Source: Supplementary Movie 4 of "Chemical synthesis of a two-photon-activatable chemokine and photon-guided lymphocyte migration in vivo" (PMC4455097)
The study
The authors chemically synthesise human CCL5 carrying light-removable groups (hCCL5), so that a 720-nm two-photon laser focus releases active chemokine at a chosen point, and use it to study how mouse T cells respond.

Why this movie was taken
It tests the method during cell-cell contact. In vitro-activated mouse CD8+ T cells (presumably OT-I, which recognise the OVA peptide) were placed with OVA peptide-pulsed, activated CD4+ T cells serving as antigen-presenting target cells, on an ICAM-coated dish in medium with hCCL5. The laser focus was placed on the side of the CD8+ T cell away from its partner. One cell is red and one unlabelled; the text does not say which type is red in this experiment (dsRed marks CD8+ cells in other assays). The grey image appears to be transmitted light. Red cross: current laser focus; red dots: its previous positions. Single panel; clock h:mm:ss, 0:00:01 to 0:04:14. Scale bar 10 µm in the movie caption (5 µm in the matching figure).

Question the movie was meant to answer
How does a CD8+ T cell in contact with a target cell behave when active CCL5 is released nearby?

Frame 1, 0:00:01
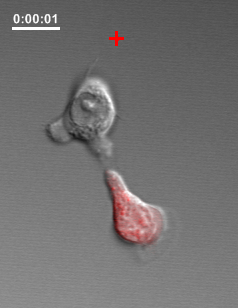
Two activated T cells are joined by a narrow contact. One is a CD8+ cell, the other a peptide-pulsed CD4+ cell serving as its target. In other work, T-cell receptor recognition of peptide-MHC, with LFA-1 binding ICAM, stops a CD8+ cell and turns its centrosome and lytic granules toward the target. Chemokine acts the opposite way: CCL5, through Gi-coupled receptors such as CCR5, drives actin growth at a front and pulls the cell away. The experiment sets these cues against each other, since caged CCL5 is silent until the laser frees it. The focus lies beyond the unlabelled cell, so by the stated design that cell is probably the CD8+ cell, although the label marks CD8+ cells elsewhere.

At this first second, the contact is a thin bridge rather than a broad, flattened synapse. The labelled cell is polarised away from its partner, with a thin, spread lamella on its far side and a tapered, uropod-like tail at the bridge. The unlabelled cell extends a process toward that tail and a second blunt one sideways; its granular organelles crowd between nucleus and contact, which fits either synaptic polarity or an ordinary rear-positioned organelle cluster. A fine fibre, but no broad front, points toward the focus. This is effectively the baseline.

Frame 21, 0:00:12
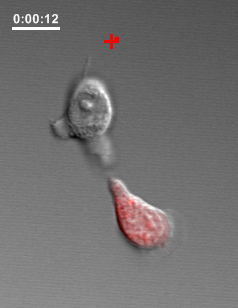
The labelled cell keeps crawling along the polarity it already had, while the unlabelled cell does not yet show a chemotactic response. The labelled cell's body and tapered tail both advance about 1.5 µm in 11 s (taking the bar as 10 µm), roughly 8 µm/min and ordinary for an activated T cell. Its tail follows steadily, as expected if actin growth at the front is coupled to actomyosin contraction at the rear. The lower part of its lamella withdraws while the flank lamella persists, so the front is being remodelled. Because it moves away from the focus, released CCL5 is an unlikely cause.

The unlabelled cell's process lengthens toward the departing tail while its sideways process shrinks. Traction through an adhesive tether could explain the lengthening, as could active protrusion; the faint, out-of-focus bridge cannot distinguish them. Freed CCL5 could diffuse the few micrometres to this cell within seconds, but its fine fibre only pivots and no broad front forms toward the source.

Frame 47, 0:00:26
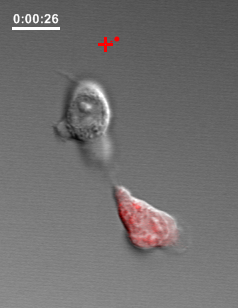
The two cells are separating while staying tethered. The labelled cell crawls on, its tail tip advancing about 2 µm in 14 s, much the same pace as before. That tail shortens and broadens as the lamella spreads again at the lower front, consistent with rear contraction following new protrusion. Between the cells, the unlabelled cell's broad process recedes slightly and a thin strand now spans the widening gap. This favours traction on an adhesive tether over active protrusion. A firm, flattened synapse would probably have held the partners together, so any antigen-driven stop signal here is weak or absent.

The unlabelled cell still shows no chemotactic front, although the focus has been moved about 1.4 µm. Its body shifts about half a micrometre away from the laser, and its fine fibre keeps its length of about 4 µm while swinging some 75° away from the focus, mostly in the first 10 s. The fibre's base shifts along the cell margin but the nucleus barely turns, so cortical flow may be carrying it, or the fibre may simply be swinging loose.

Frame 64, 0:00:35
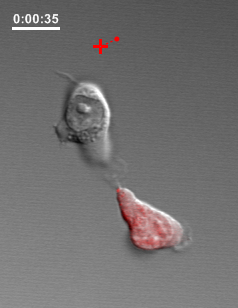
The labelled cell pushes on at its front while its rear is nearly held in place, so the two ends are briefly uncoupled. The leading side of its body advances about 1 µm in 9 s, but the tail tip moves only a few tenths of a micrometre, and a neck forms between them. Continued adhesion at the rear or a lag in rear contraction could do this. Its flat lamella gathers into a smaller, ruffled edge, probably because actin retraction outpaces attachment to ICAM.

From about 30 s, thin curved membrane outlines become visible between the cells. They could be a new veil-like protrusion or slack membrane left by separation; their owner is unclear, and a focal shift may help reveal them. They weaken my earlier picture of a single taut tether.

The unlabelled cell still forms no front toward the laser, now about 1 µm further along its path. Its nucleolus shifts slightly away from the laser, and its fibre has stopped swinging. Its nuclear outline only sharpens with focus.

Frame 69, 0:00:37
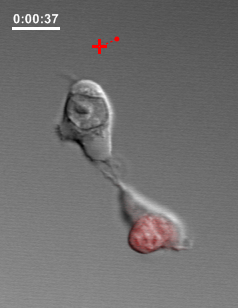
The two cells are still attached, and their link is a small set of membrane strands rather than a broad synapse. At least two strands run from the end of the unlabelled cell's process and converge on the labelled cell's tail tip, which barely moves. They are probably tethers drawn out of an adhesive contact as the cells separated, though which membrane supplies them is unclear. Because they sharpen abruptly with a change of focal plane, the outlines I noted from 30 s need not have been new protrusions.

The label's sudden restriction to the rounded body also reflects the new plane, so it is not withdrawal of cytoplasm from the tail. It shows that tail and body occupy different heights, and the tail may be partly off the ICAM surface, which would limit its grip there.

The unlabelled cell shows no front toward the laser; its nucleolus reverses contrast and its fibre fades through defocus. Two seconds is too short to establish any change in crawling.

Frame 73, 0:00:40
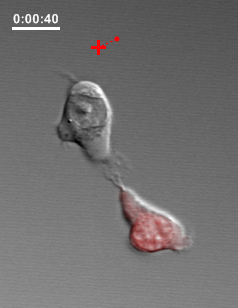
The cells stay tethered, and the unlabelled cell still sends no front toward the freed CCL5. Almost nothing moves until about 39 s, when the focal plane shifts again. The label reappears through the labelled cell's tail right to its tip, confirming that cytoplasm had never withdrawn from it. The tail tip and body now lie at most about half a micrometre further from the partner, too little to separate crawling from refocusing.

In this plane the strands at the tail look kinked and looped, and other faint, frayed strands trail from the unlabelled cell's process. Slack tethers would carry little tension, which weakens my earlier view that traction was stretching this process; they may be retraction fibres or membrane left over from a wider contact.

The unlabelled cell's fibre returns with its direction unchanged, so it persisted. Its sideways process now looks like a smooth lobe instead of a spiky edge, probably a different height of the same protrusion.

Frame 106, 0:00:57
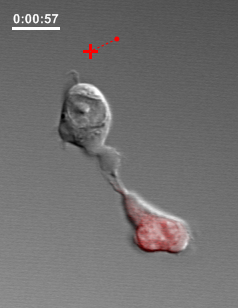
The unlabelled cell is reshaping its contact end without making any front toward the freed CCL5. Its broad process narrows to a neck, while from about 48 s a translucent, unlabelled lobe fills out among the frayed strands beyond it. Cortical contraction could be squeezing cytoplasm into this lobe, or a loose membrane veil may be unfolding. The neck could be an early uropod, but the sideways process also flattens, so general retraction fits too, and the margin facing the laser draws back slightly rather than advancing. A refractile granule moves about 1 µm along the nucleus to the margin, away from the contact, and fades as it leaves this plane. The fibre swings back and curls into a hook, so it is flexible and a poor guide to chemotaxis.

The labelled cell's rear catches up by about 1 µm (roughly 4 µm/min) as cytoplasm fills its leading edge and the ruffle there disappears. The strands straighten as its tail leaves, so any slack was temporary and the tethers are probably under tension again.

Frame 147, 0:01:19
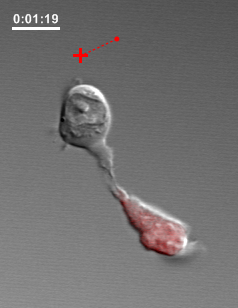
The pair has stopped separating, and the labelled cell is probably being held back through its tail. Its body drifts back slightly while its label-filled tail tip moves back about 1.5 µm toward the partner, thickening and forking at the start of the strands. The labelled cell therefore supplies at least the roots of these tethers, partly settling who owns them. Tether tension or cytoplasm flowing rearward could extend the tip. At its front, a thin lamella grows about 3 µm from roughly 1:08, but the body does not follow it, so protrusion here is not yet converted into traction.

The unlabelled cell's translucent lobe thins and draws back as the neck behind it widens into a smooth taper. The lobe was therefore transient, and cortical contraction of this process could be pulling on the tethers. Its lower flank rounds up, leaving faint retraction fibres, and its hooked fibre shortens from about 3 to 1 µm. This looks like retraction; although the laser now lies about 6 µm away, no front advances toward it.

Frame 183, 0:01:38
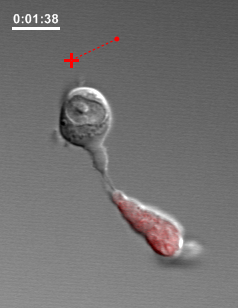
The pair remains tethered, and the labelled cell has lost traction at its front. The thin lamella it had extended folds back into a shorter, thicker, blurred ruffle, probably lifting off the ICAM. Without that grip, the leading margin of its body slips back about 1 µm toward the partner, and the bulge on its flank draws in, leaving a slimmer spindle. Tether tension or its own cortical contraction could do this. Its tail tip loses its fork and becomes blunt but stays drawn out toward the partner, so the fork was transient and the rearward extension was not.

The unlabelled cell's process swings sideways by about 2 µm at its tip and ends in a smoother taper. The tail tip moves only about half as far, so pulling by the partner alone is unlikely; uneven contraction in the process probably contributes. The strands stay straight and about 4 µm long.

The margin facing the laser recedes about half a micrometre, and its fibre remains a short stub. The granular organelles still sit between nucleus and contact, so neither shape nor organelles show repolarisation toward the freed CCL5. A sharper nuclear outline probably reflects focus.

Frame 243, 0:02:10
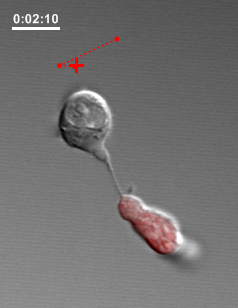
The two cells are now drawing apart mainly by shortening themselves, not by crawling. The unlabelled cell withdraws its contact process by about 2.5 µm in a steady retraction, its base broadening into a cone, while the labelled cell's tail moves about 1.5 µm the other way. The labelled cell's leading margin slips slightly back, so this cell is contracting rather than advancing. Its tail swells into a rounded bulb behind a waist, probably as cortical tension redistributes cytoplasm, and a tiny unlabelled protrusion appears beside the tether root after 2:00.

The strands merge into one straight thread, which lengthens from about 4 to 7 µm without breaking. In other work, separating T cells draw out similar membrane nanotubes; here membrane probably feeds in from the withdrawn process.

The unlabelled cell still lacks a front, although the focus has reversed about 5 µm away. Its facing margin recedes another half micrometre and its fibre nearly disappears. Withdrawal from the partner could precede chemotaxis, but general contraction explains it equally well.

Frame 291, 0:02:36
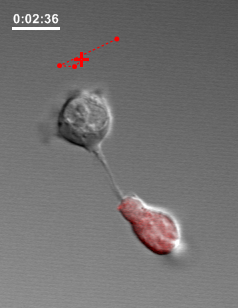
The unlabelled cell is making its first protrusions toward the freed CCL5 while it withdraws from its partner. From about 2:27 its smooth laser-facing margin breaks into small ruffles, the first convincing sign of actin growth on that side; their blur shows they lie outside the plane of the body outline. CCL5 signalling through Rac could produce them. The delay of more than two minutes does not settle the cause: in the same study, lone CD8+ cells given the same freed CCL5 took from about half a minute to over five minutes to send a process toward it, so the contact need not explain the wait. If a synapse did contribute, other work shows CXCR4 and CCR5 recruited there and chemokine receptors shifting from Gi to Gq coupling, which favours adhesion over migration (PMC7848080). A faint process also grows about 3 µm from its side flank from about 2:19, before the ruffles, so spontaneous exploration remains possible. The cell body has not yet advanced.

At the opposite end, the contact process draws in by about 3 µm, leaving a narrow, uropod-like nub. The tether lengthens to about 10.5 µm almost entirely from this side, because the labelled cell's tail barely moves. The labelled cell's body rounds up and its front ruffle shrinks, so it has stalled.

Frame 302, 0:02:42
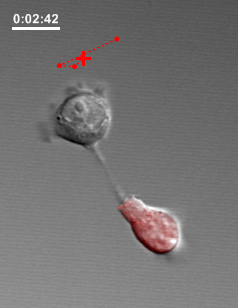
The unlabelled cell is extending its new protrusions toward the freed CCL5 while still drawing away from its partner. Along the laser-facing side, the low ruffles become separate knobs and folds reaching roughly 1 µm further out, and the side process persists. This continued outgrowth strengthens the case for actin assembly on that side, as Gi-Rac signalling would produce. The protrusions stay blurred while the body outline is sharp, so they lie at another height, and whether they grip the ICAM cannot be told. Spontaneous ruffling or blebbing remains possible.

Behind, the contact nub withdraws about 1 µm and the tether lengthens by a similar amount, to roughly 11.5 µm. The tether fades from about 2:39, when the focal plane shifts, but is still traceable to both cells, so it has not broken. The sharper nucleolus is likewise a focal effect.

The labelled cell remains stalled, its tail root fixed. The waist behind its body is slightly smoother, perhaps as cortical tension evens out.

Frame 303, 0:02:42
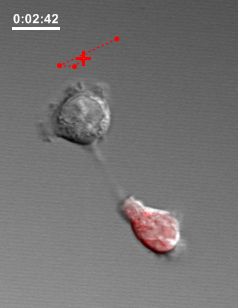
Neither cell measurably moves within this same clock second. The focal plane shifts, and it shows the unlabelled cell's protrusions at their own height. The blurred knobs facing the laser resolve into several separate, crumpled folds and short projections, and the side process into a frayed tip. These look more like actin-supported ruffles than smooth, rounded blebs, but they do not form one broad lamella. Similar small projections appear along the flank and beside the tether root, and faint ruffles fringe the labelled cell's leading edge. Protrusion is therefore not confined to the side facing the freed CCL5, which leaves general ruffling a real alternative to a directed response.

The ruffles and the body outline are sharp in different planes, but this alone does not show which lies against the ICAM.

The tether dims because it lies outside this plane; both ends remain attached. The labelled tail tip fades for the same reason, not through retraction.

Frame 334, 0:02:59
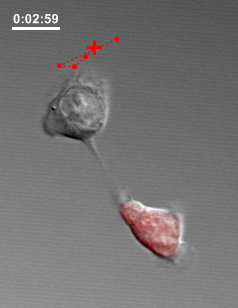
The unlabelled cell has begun to move its body toward the freed CCL5, the first advance that protrusion alone cannot explain. Its nucleus shifts about 1 µm and its rear margin about 1.5 µm that way in 17 s (roughly 3.5–5 µm/min). Ahead of them, the crumpled folds extend a further 1–2 µm and merge into a broader, veil-like front. Actin assembly is probably now coupled to adhesion and rear contraction, as chemotaxis requires. The narrowed root of its tether trails like a uropod, and the tether stretches by about 1 µm without breaking.

Direction is still not settled: the frayed side process also fills into a wide, smooth lobe, so the cell is spreading on two sides. Over the same time the focus is moved about 3 µm along its track, away from the cell, so the advance does not close the distance to the source and could be a response to CCL5 already released.

The labelled cell also resumes spreading, but away from the laser. Its waist fills out and its front becomes angular, advancing about 1–1.5 µm at the lower edge. A general recovery of protrusion in both cells therefore remains possible.

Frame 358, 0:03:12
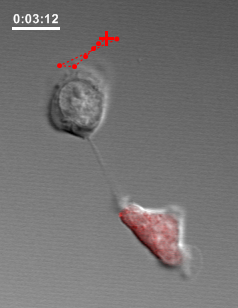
The unlabelled cell is resolving its two-sided spreading into one front facing the freed CCL5. Its side lobe retracts about 1.5 µm, while the folds ahead of the nucleus advance by a similar amount, with a faint, out-of-focus veil spreading toward the shifted laser from about 3:09. Competition for actin regulators, or contraction of the losing protrusion, could explain this. The nucleus follows about 1.2 µm in 13 s (roughly 5.5 µm/min), but the rear margin somewhat less, so the rear lags. A refractile granule runs about 4.5 µm forward along the flank, slowly at first and then, from about 3:05, at close to half a micrometre per second, far faster than the nucleus. That pace fits motor-driven transport, though carriage by streaming cytoplasm is possible.

Its tether root narrows from a cone to a thread, yet still holds. The labelled cell crawls the opposite way again: its front moves almost 2 µm, its tail tip 1 µm or less, and a thin lamella spreads ahead, so it is elongating. CCL5 guidance of the unlabelled cell is now more plausible, but both cells also fit spontaneous separation along their shared axis.

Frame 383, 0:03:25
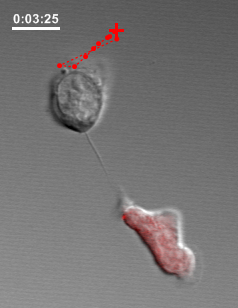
The unlabelled cell is now crawling steadily, with its body catching up to the front it built. Its nucleus advances about 1.2 µm in 13 s (roughly 5.5 µm/min, the same pace as before), lengthening so that its leading edge gains a little more, while the folds ahead barely extend, so the gap between them narrows. The rear now keeps pace, also following about 1.2 µm, and rounds into a symmetric cone, probably because actomyosin contraction is pushing the contents forward. Granular organelles trailing behind the nucleus now fit a migrating cell better than a synapse. The refractile granule runs another 3.5 µm into the front and stops there at about 3:20; it travels nearly three times as far as the nucleus, so body movement alone does not carry it.

The faint veil persists on the laser side, but the nucleus heads nearer the earlier foci than the latest one, to which the laser has moved almost 3 µm. Lingering CCL5 or simple persistence could explain this.

The labelled cell pours cytoplasm almost 3 µm forward into a rounded lobe behind its existing lamella, while its tail moves under 1 µm. The tether stretches to about 15 µm, still intact.

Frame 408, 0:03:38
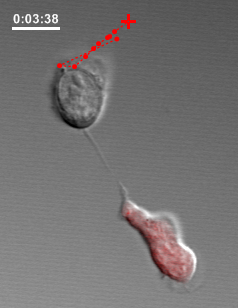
The unlabelled cell's crawling slows while its rear catches up and its front spreads on the shoulder nearer the laser. Its nucleus advances only about 0.65 µm in 13 s (roughly 3 µm/min, half its earlier pace), whereas the rear margin advances almost 1 µm and rounds from a cone into a dome. Cortical tension probably smooths the rear as cytoplasm leaves it, stranding the tether root slightly to one flank. Ahead, the faint veil becomes a more distinct folded lobe, suggesting continued actin-driven ruffling, though focus may sharpen it. The refractile granule stays at the opposite shoulder, so its run did not mark the new front. This bias fits freed CCL5, but the body lags the laser, which retreats another 3 µm.

The labelled cell stretches away from it: its rounded front advances about 1 µm while its upper flank lobe retracts. Its tail narrows and label reaches about half a micrometre further back, which could be pulling at the tether but is small enough to be a gradual change of focus. The tether's length stays nearly constant and it remains intact.

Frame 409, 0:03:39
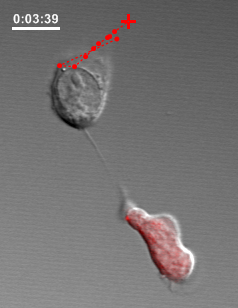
Neither cell measurably crawls in this second. The focal plane shifts, and the new height shows how each cell is built. The unlabelled cell's nucleus and rear stay in place, while its folded lobe on the shoulder nearer the laser is visible in this plane too. That supports a real protrusion with some depth, rather than one created by focus. Fine projections also fringe its opposite flank, so small-scale ruffling is still not exclusive to the side facing the freed CCL5. Granular organelles remain gathered behind the nucleus, as in a migrating T cell.

The labelled cell's tail appears blunt, with its label ending a little over 1 µm short of the previous tip and a blurred cone continuing into the tether. This is too abrupt for retraction; the tail root probably lies at a different height from the body. Short, thin projections at its leading edge fit continued exploration there. The tether remains traceable to both cells.

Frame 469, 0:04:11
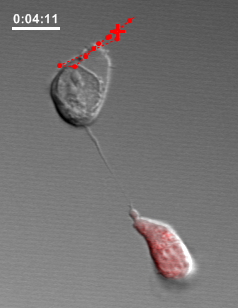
The unlabelled cell is building a lamella toward the freed CCL5 while its body pauses. The folded lobe becomes a broad, sharply bounded sheet with a ruffled rim, its visible edge about 2–3 µm further toward the laser track; the drawn track hides part of one flank, but ruffles are visible on both sides of it. Some sharpening is focal, but the rim advances progressively from about 3:49. The sheet is nearly free of granules, as expected of dense actin. The nucleus barely moves (about 0.2 µm) and the rear advances only about half a micrometre, so protrusion again precedes traction. After about 4:00 the refractile granule runs roughly 3.5 µm from the opposite shoulder toward this front, so its earlier stop was only a pause. Front and laser now converge, because the focus has also moved back toward the cell, closing the gap from about 9 to 4–5 µm. This strengthens guidance without excluding spontaneous polarity.

The labelled cell contracts rather than advances: its waist and flank bulge smooth into a club, its tail draws in about 1.5 µm, and the blurred cone becomes a beaded root. The tether remains traceable but kinks near the unlabelled cell, suggesting uneven tension or local stiffness.

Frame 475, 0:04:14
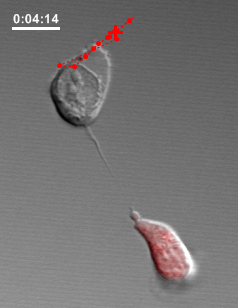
The pair ends the movie with the unlabelled cell holding its lamella toward the freed CCL5 while its body stays paused. Over these 3 s its nucleus, rear and sheet rim barely move, and a fine spike on the sheet's flank fades. The sheet is therefore sustained without yet pulling the nucleus forward.

The labelled cell keeps drawing in its rear. Its bead-like tail root moves steadily about 0.5 µm away from the partner and rounds up behind a narrower neck, while its front hardly advances. Cortical contraction, or membrane tension pinching cytoplasm into a bead, could do this. The tether can be followed along its whole length of about 19 µm, faint in the middle but unbroken.

Overall, the unlabelled cell left a weak contact and built a front toward the CCL5 source, consistent with chemokine guidance overriding contact. Its delay of more than two minutes falls within the range of lone CD8+ cells in the same study, so it shows neither that the contact held the cell back nor that the CCL5 started the response. The partner's independent movement and the lack of a laser-only control leave spontaneous separation possible.

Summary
CCL5 freed by the laser should drive actin growth through receptors such as CCR5, while antigen recognition and LFA-1 adhesion should hold a T cell at its partner. The pair begins with only a narrow contact (0:01), and the labelled cell is already crawling away from both partner and laser. By 0:40 frayed strands join them. From about 1:38 to 2:10 both cells contract, and the strands become one thread as the unlabelled cell withdraws its contact process; meanwhile its laser-facing margin slowly recedes, by about 2.5 µm in all. That cell's first ruffles toward the laser appear at about 2:27. Its nucleus starts moving that way by 2:59, at about 3.5–5.5 µm/min until 3:25. A competing side lobe retracts by 3:12, and a broad, organelle-poor lamella spreads toward the laser track from about 3:49, although the body pauses. By 4:14 the nucleus has advanced about 4 µm since 2:42. The tether is about 19 µm long and unbroken. Lengths take the bar as 10 µm.

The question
Partly. If the unlabelled cell is the CD8+ cell, as laser placement suggests, it withdraws from its target and polarises toward freed CCL5. The frames at 0:40 (no front), 2:36 (first ruffles), 3:12 (front dominating) and 4:14 (lamella) show this. Chemokine guidance overriding a contact is therefore plausible; elsewhere, a chemokine gradient did stop cytotoxic T cells from damaging their targets (PMC12259268). Three things limit the claim: the contact never looked like a firm synapse, the partner left independently and moved farther overall (about 9 µm), and neither a laser-only control nor an antigen-free target is shown. In the study's companion movie of a broad contact, the pair stayed together for seven minutes despite the laser, so contact strength probably matters. The lamella facing the laser is the strongest evidence, but it comes from one cell, the drawn track hides part of its rim, and the nucleus moved some 40° off the direction of the farthest focus.

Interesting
1. The cells draw out a membrane tether to about 19 µm, and its root on the labelled cell ends as a bead. It could be a nanotube or retraction fibre that transmits force or material. I am confident it persists, unsure of its owner and function. Differently coloured membrane dyes, actin labelling and laser cutting would test ownership and tension.

2. The unlabelled cell retracts for over two minutes before building a front. Lone CD8+ cells in the same study took from about half a minute to over five minutes to send a process toward freed CCL5, so this wait may be ordinary variation rather than a cost of contact. Old contact polarity, chemokine receptors held at a synapse (PMC7848080) or slow build-up of CCL5 could each add to it. Imaging calcium or Rac activity, with uncaging begun at different times, plus CCR5 blockade and antigen-free targets, would separate these.

3. A refractile granule creeps, then from about 3:05 to 3:20 runs almost 7 µm past the nucleus at nearly half a micrometre per second, stops for some 40 s, and moves another 3.5 µm toward the new lamella after about 4:00. The speed fits a motor on microtubules, though cytoplasmic flow is possible. I am fairly sure it is one granule up to the stop, and less so afterwards, because a fainter spot already lay there. Tracking labelled lysosomes and microtubules, with and without nocodazole, would test this.

